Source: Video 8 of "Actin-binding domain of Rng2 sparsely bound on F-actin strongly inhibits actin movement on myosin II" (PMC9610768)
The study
The authors use purified proteins to test how Rng2CHD, the 181-residue calponin-homology actin-binding domain of the S. pombe IQGAP Rng2, affects rabbit skeletal muscle actin filaments and their interaction with myosin.

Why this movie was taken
To look directly at filaments with different amounts of Rng2CHD by high-speed atomic force microscopy. There are no cells and no fluorescence; colour shows height, brighter being taller. Actin (0.59 µM) was premixed with Rng2CHD for at least 10 min and loosely held on a positively charged lipid bilayer. Four panels: 4A control, 0 µM (top left); 4B, 0.25 µM (top right); 4C, 0.85 µM (bottom left); 4D, 5.7 µM (bottom right). The printed binding densities (15, 40, 85%) are estimates from the dissociation constant. Red and green arrowheads were added by the authors to mark features they attribute to Rng2CHD. Imaged at 2 frames per s; clock in seconds; panels may end at different times and go black. Scale bars 25 nm.

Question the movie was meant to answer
Can Rng2CHD be seen on actin filaments, and how does filament appearance compare between concentrations and over time?

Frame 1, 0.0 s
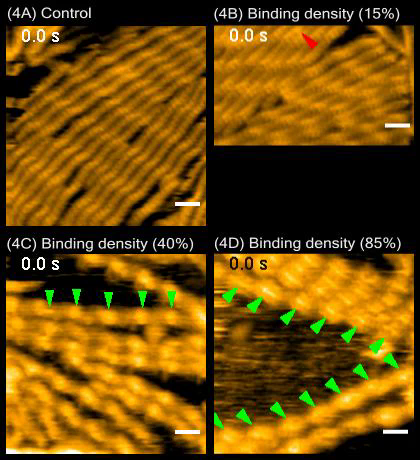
Actin filaments are two-stranded helices of actin subunits whose strands cross about every 36 nm, a repeat AFM can detect as periodic height. In fission yeast, the IQGAP Rng2 helps build the actomyosin ring that divides the cell. Rng2CHD is only its actin-binding domain, and because it was premixed with actin, binding should already be near equilibrium. The experiment asks whether the bound domain can be seen, whether it stays put, and whether filaments look different as it increases. Myosin is not described as part of this preparation, so the movie can show filament structure but not motor inhibition.

In the control, bare filaments lie side by side on the bilayer as slender, fairly even ridges with a shallow helical modulation. At 15%, the packed filaments still look much like bare actin, and the red-marked site does not stand out clearly. At 40% and 85%, the filaments look thicker and carry tall, regularly spaced blocks, as expected if added protein decorates them. The green-marked blocks sit roughly 30 nm apart, close to or slightly below the usual half-helical repeat, so they probably reflect decorated crossovers rather than single Rng2CHD molecules. Differences in packing, tip broadening and height scaling could also contribute, and one frame cannot show how long any feature lasts.

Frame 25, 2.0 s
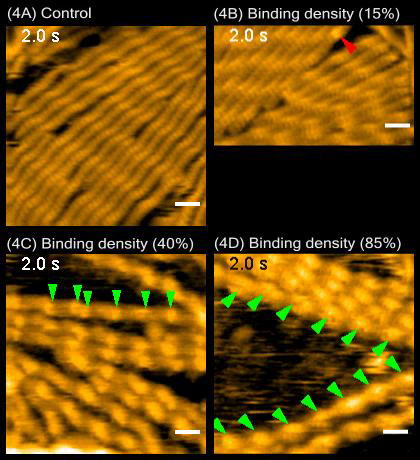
Rng2CHD at partial binding appears to load and unload a helical array that itself stays put. The edge filament at 40% keeps five broad blocks about 32 nm apart, near a half-helix, in every scan; what changes is each block's height and width. Close pairs of marks appear from 0.5 s, two at 1.0 s and one at 2.0 s, about 10–13 nm apart. Each pair sits on one widened block rather than on two crossovers. The pair still present at 2.0 s has lasted since 1.0 s, so it is not a single-scan flicker. Several domains probably share each crossover and shift along it by two or so subunits of a strand, although slight rolling could also widen a block.

At 15%, a distinct rounded bump beside a gap becomes the tallest feature in the field at 0.5 s and stays in place through 2.0 s. The fainter site marked at 0.0 s, about 37 nm away, is gone, so a separate binding event is more plausible than one molecule hopping.

At 85%, the block array persists with only small shifts. Control filaments shift but gain no such blocks, so movement alone is an unlikely source.

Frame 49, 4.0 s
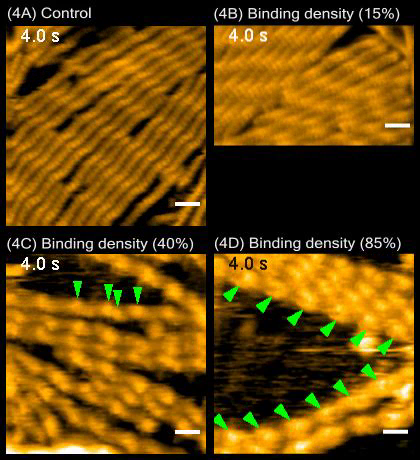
Rng2CHD probably keeps exchanging on the 40% edge filament without any crossover being lost from view. Marks fall from six to four by 2.5 s and three by 3.0 s, then return to four by 4.0 s, but all five blocks can still be traced in each scan and the unmarked ones are mostly just lower. At 3.5 s two adjacent blocks are weak while the other three on the same filament stay tall, and the weak ones have recovered by 4.0 s. Because tall and weak blocks share the same scan, poor tip contact everywhere cannot be the reason; local release and rebinding of a few domains fits better, with local rolling still possible. The old close pair is gone by 2.5 s, and another appears at 4.0 s on the next block.

At 15%, the bump beside the gap stays in place through 3.0 s and is absent at 3.5 s. It therefore lasted at least 2.5 s, and its one-scan disappearance looks like release of one domain or a small cluster, though the gap also reshaped a little.

The 85% array persists with spacing near 32 nm, as rapid refilling would predict. A tall, unidentified particle between its filament groups moves toward the upper one. Control filaments still gain no blocks.

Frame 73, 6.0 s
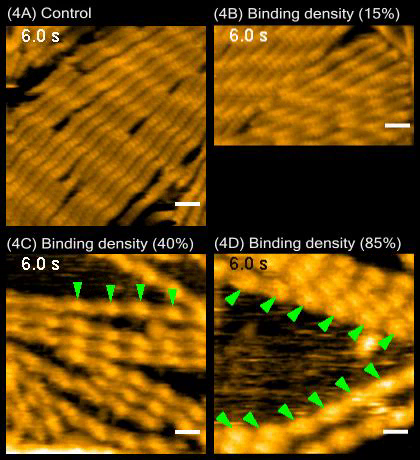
The actin helix keeps setting where Rng2CHD shows, while the amount on each block seems to vary. On the 40% edge filament, marks rise from four to five at 4.5 s and six at 5.0 s, then return to four by 5.5 s, yet the same five blocks remain. The block at the outer end of the array is unmarked at 5.5 and 6.0 s because it is low, not because it has gone. The close pair of 4.0 s reads as one block at its midpoint by 4.5 s, and another pair, about 12 nm apart at 5.0 s, is gone by 5.5 s. Both fit bound groups spreading or merging within one crossover, although filament shifts could blur them.

By 6.0 s the four marked blocks are almost evenly spaced, roughly 29–33 nm apart, and line up with blocks on neighbouring filaments. Bare control filaments also show low crossovers in register, so packing of helices is enough to explain the alignment. This supports reading each block as a decorated crossover carrying several domains.

At 85%, six marked blocks persist along each edge, as continuous re-occupation would predict. The 15% filaments show no marked site and no bump as tall as the earlier one.

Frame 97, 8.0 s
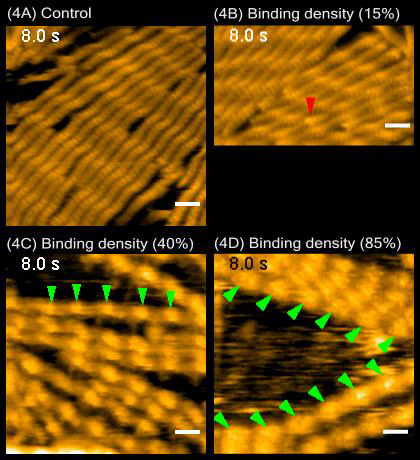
Rng2CHD at 40% still seems to fluctuate around a steady average, probably through rapid binding and release. On the edge filament, marks go from four to six at 6.5 s, only two at 7.0 s, then four at 7.5 s and five at 8.0 s. The drop at 7.0 s is partial: the block between the two marked ones and the one beyond them shrink but can still be traced, and both stand taller again by 7.5 s. If each crossover carries several domains, losing a few and regaining them within half a second would look like this; a local roll of the filament could do the same. Close pairs at 6.5 and 7.5 s each lie on one broad block and read as single blocks in the next scan. At 8.0 s, marks are 25–36 nm apart, but the blocks beneath them are more even, about 26–33 nm apart, so the helix sets the rhythm and uneven loading probably shifts each apparent peak.

At 15%, a small bump stands out at 8.0 s after several scans without one, probably a rare binding event. At 85%, the array persists except for one mark beside the tall particle, absent at 7.0–7.5 s; scan streaks there make tip disturbance as likely as release. Control filaments shift without gaining blocks.

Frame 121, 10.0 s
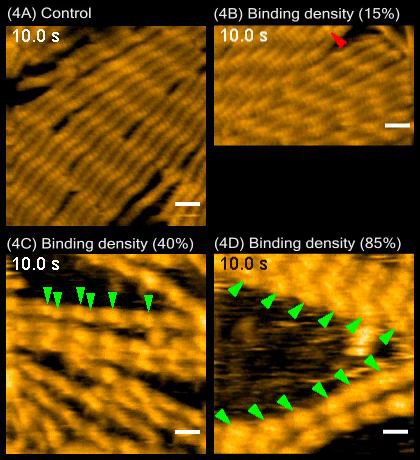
Rng2CHD at 40% now shows its clearest split blocks. The edge filament goes from five marked blocks at 8.5 s to four at 9.0 and 9.5 s, then six marks at 10.0 s, including two pairs about 10 nm apart. The same five blocks lie beneath them throughout. The pair centres are about 33 nm apart, and the next marks follow at roughly 27 and 36 nm, so each pair probably represents two bound groups around one crossover. Filaments in the lower fan look somewhat smoother at 10.0 s, but similar dips have come and gone in earlier scans, so changing tip tracking or rolling is as likely as local release.

At 15%, the bump of 8.0 s is gone by 8.5 s. A new one at 10.0 s lies about 85 nm from it and beside the same gap, within about 10 nm of the bump that lasted from 0.5 to 3.0 s. Rng2CHD may have rebound near that spot, perhaps because the filament is more exposed at the gap or slightly distorted there.

At 85%, both edge arrays keep six marks while the tall particle comes and goes, so it is not needed for decoration. Control filaments gain no blocks.

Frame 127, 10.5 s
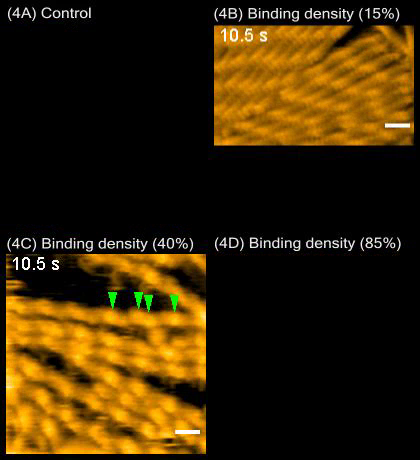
Rng2CHD at 40% still looks dynamic but tied to the actin helix. On the edge filament, one marked block stays in place while the two neighbouring blocks on one side lose their close pairs of marks; both remain as lower, flatter swellings, as partial unloading would leave them. On its other side, a single marked block broadens into a pair about 10 nm apart. Counting the new pair as one unit, marked positions are about 31 nm apart, which again supports two bound groups around one crossover.

Filaments in the lower fan regain stronger blocks. Because many change together within half a second, poorer tip tracking or rolling in the scan before is more likely than release and rebinding on all of them.

At 15%, the bump of 10.0 s is already gone, consistent with brief binding. The control and 85% recordings have ended, so their blank panels say nothing about dissociation.

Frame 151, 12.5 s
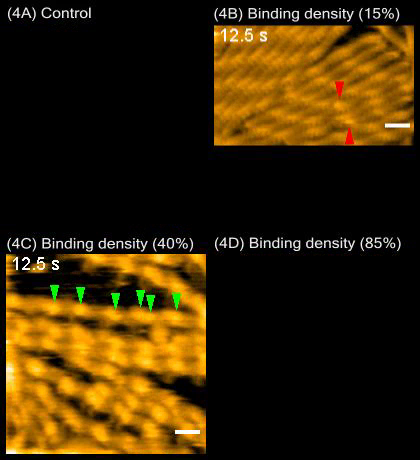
Rng2CHD at 40% keeps turning over on the edge filament, and a broad, split block can last. A pair of marks about 10 nm apart is present by 11.0 s and stays in place through 12.0 s; by 12.5 s only one member is marked. It therefore lasts at least 1 s, like the pair seen from 1.0 to 2.0 s, while others last a single scan. A persisting pair need not be the same molecules, since fresh domains could replace those that leave. In single-molecule work on another calponin-homology actin-binding region, that of utrophin, domains stayed on actin for about 1 s on average (PMC7688639), so exchange within such a period is plausible here.

The pair marked at 10.5 s becomes one block near its midpoint by 11.0 s and is a pair again at 12.5 s. This supports one crossover whose bound groups look merged or split as occupancy changes, though slight rolling could do the same. All five blocks remain about 32 nm apart, so the helical pattern outlasts changes in any one block.

At 15%, two small bumps roughly 20 nm apart are marked at 12.5 s after scans without one, probably sparse new binding. A single scan cannot show whether they last or are linked.

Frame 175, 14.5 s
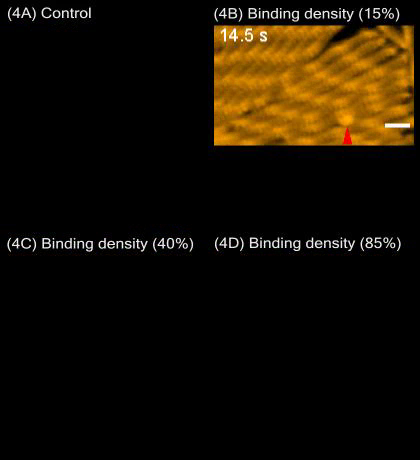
Rng2CHD at 15% shows a second long-lived site, as distinct as the one beside the gap from 0.5 to 3.0 s. Of the two sites marked at 12.5 s, one is unmarked by 13.0 s while the other stays marked through 14.5 s, so they do not disappear together. The survivor is barely taller than its surroundings at 13.0 s and then stands out strongly from 13.5 to 14.5 s. It may have emptied and been refilled, or been a cluster that shrank and grew. At 14.0 s it lies about 6 nm to one side and then returns while the wider field stays in register, so one domain leaving as another binds nearby, or a local roll, is likelier than the whole field sliding. By 14.5 s it is a rounded bump about 13 nm wide. Tip broadening could make one small domain look that large, but a small cluster is also possible.

At 40%, the last scan, at 13.0 s, shows the close pair merged into one block near its midpoint again. Marks are 21–39 nm apart, but the five blocks beneath them are more even, about 30–34 nm, as expected if uneven loading shifts the apparent peak of a fixed crossover. That recording then ends, so its blank panel is not dissociation.

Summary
Actin filaments are two-stranded helices, and Rng2CHD adds height where it binds. With premixing near equilibrium, the movie should show exchange rather than initial binding. Bare control filaments shift but stay slender and gain no tall blocks before their recording ends (by 10.5 s). At 15%, filaments look nearly bare, with sparse bumps: one beside a gap stays from 0.5 to 3.0 s and is gone at 3.5 s, some last one scan (8.0, 10.0 s), and one recurs from 12.5 to 14.5 s, faint at 13.0 s. At 40%, the edge filament carries the same five blocks, about 32 nm apart, in every scan through 13.0 s. The marks fluctuate between two and six because individual blocks grow, widen or shrink, not because they vanish. Pairs of marks about 10–13 nm apart sit on single widened blocks, probably bound groups around one crossover; some last one scan, others at least 1 s (1.0–2.0, 11.0–12.0 s). At 85%, the regular array persists until its recording ends (by 10.5 s), consistent with rapid refilling. Rolling or tip contact could explain some changes.

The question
Partly answered. Rng2CHD decoration is readily inferred at 40% and 85%, where filaments look thicker and blockier than control (0.0, 4.0, 8.0 s). At 15% most filaments resemble bare actin; the clearest candidates are the bump beside the gap (0.5–3.0 s) and the rounded bump at 13.5–14.5 s. Over time, block position is stable at 40% and 85%; block height and width visibly fluctuate at 40% (3.5, 7.0, 10.5 s). Without a label, the movie cannot prove that a bump is Rng2CHD, count molecules, or separate exchange from rolling. Each condition is one field, height scales may differ between panels, and the arrowheads are the authors' choices. Myosin inhibition is not tested.

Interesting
1. Crossovers are about 34 nm apart in the control and at 15%, and about 32–33 nm at 40% and 85%. Rng2CHD at high density might tighten the actin helix slightly, far less than the roughly 25% shortening by cofilin (PMC4337605). Confidence is low to moderate: the difference is 1–2 nm from single fields, and drift, packing and calibration matter. Measure half-pitches on many filaments, or use cryo-EM.

2. A half-helix has about 13 subunits, so the printed 15% density would put about two domains on each, yet only one or two bumps usually stand out in the whole field. Most bound domains may be too small or too brief to see, so visible bumps may be clusters. Confidence is low to moderate, because the density is an estimate and tip broadening could enlarge one domain. Count and time labelled domains by single-molecule fluorescence, and repeat AFM with a binding-deficient mutant.

3. Blocks align across neighbouring filaments at 40% (6.0 s). Rng2CHD might help hold helices in register, but bare control filaments also align, so packing is the simpler explanation. Confidence in alignment is moderate, in a Rng2CHD role low. Compare register at equal filament packing and test for bundling in solution.

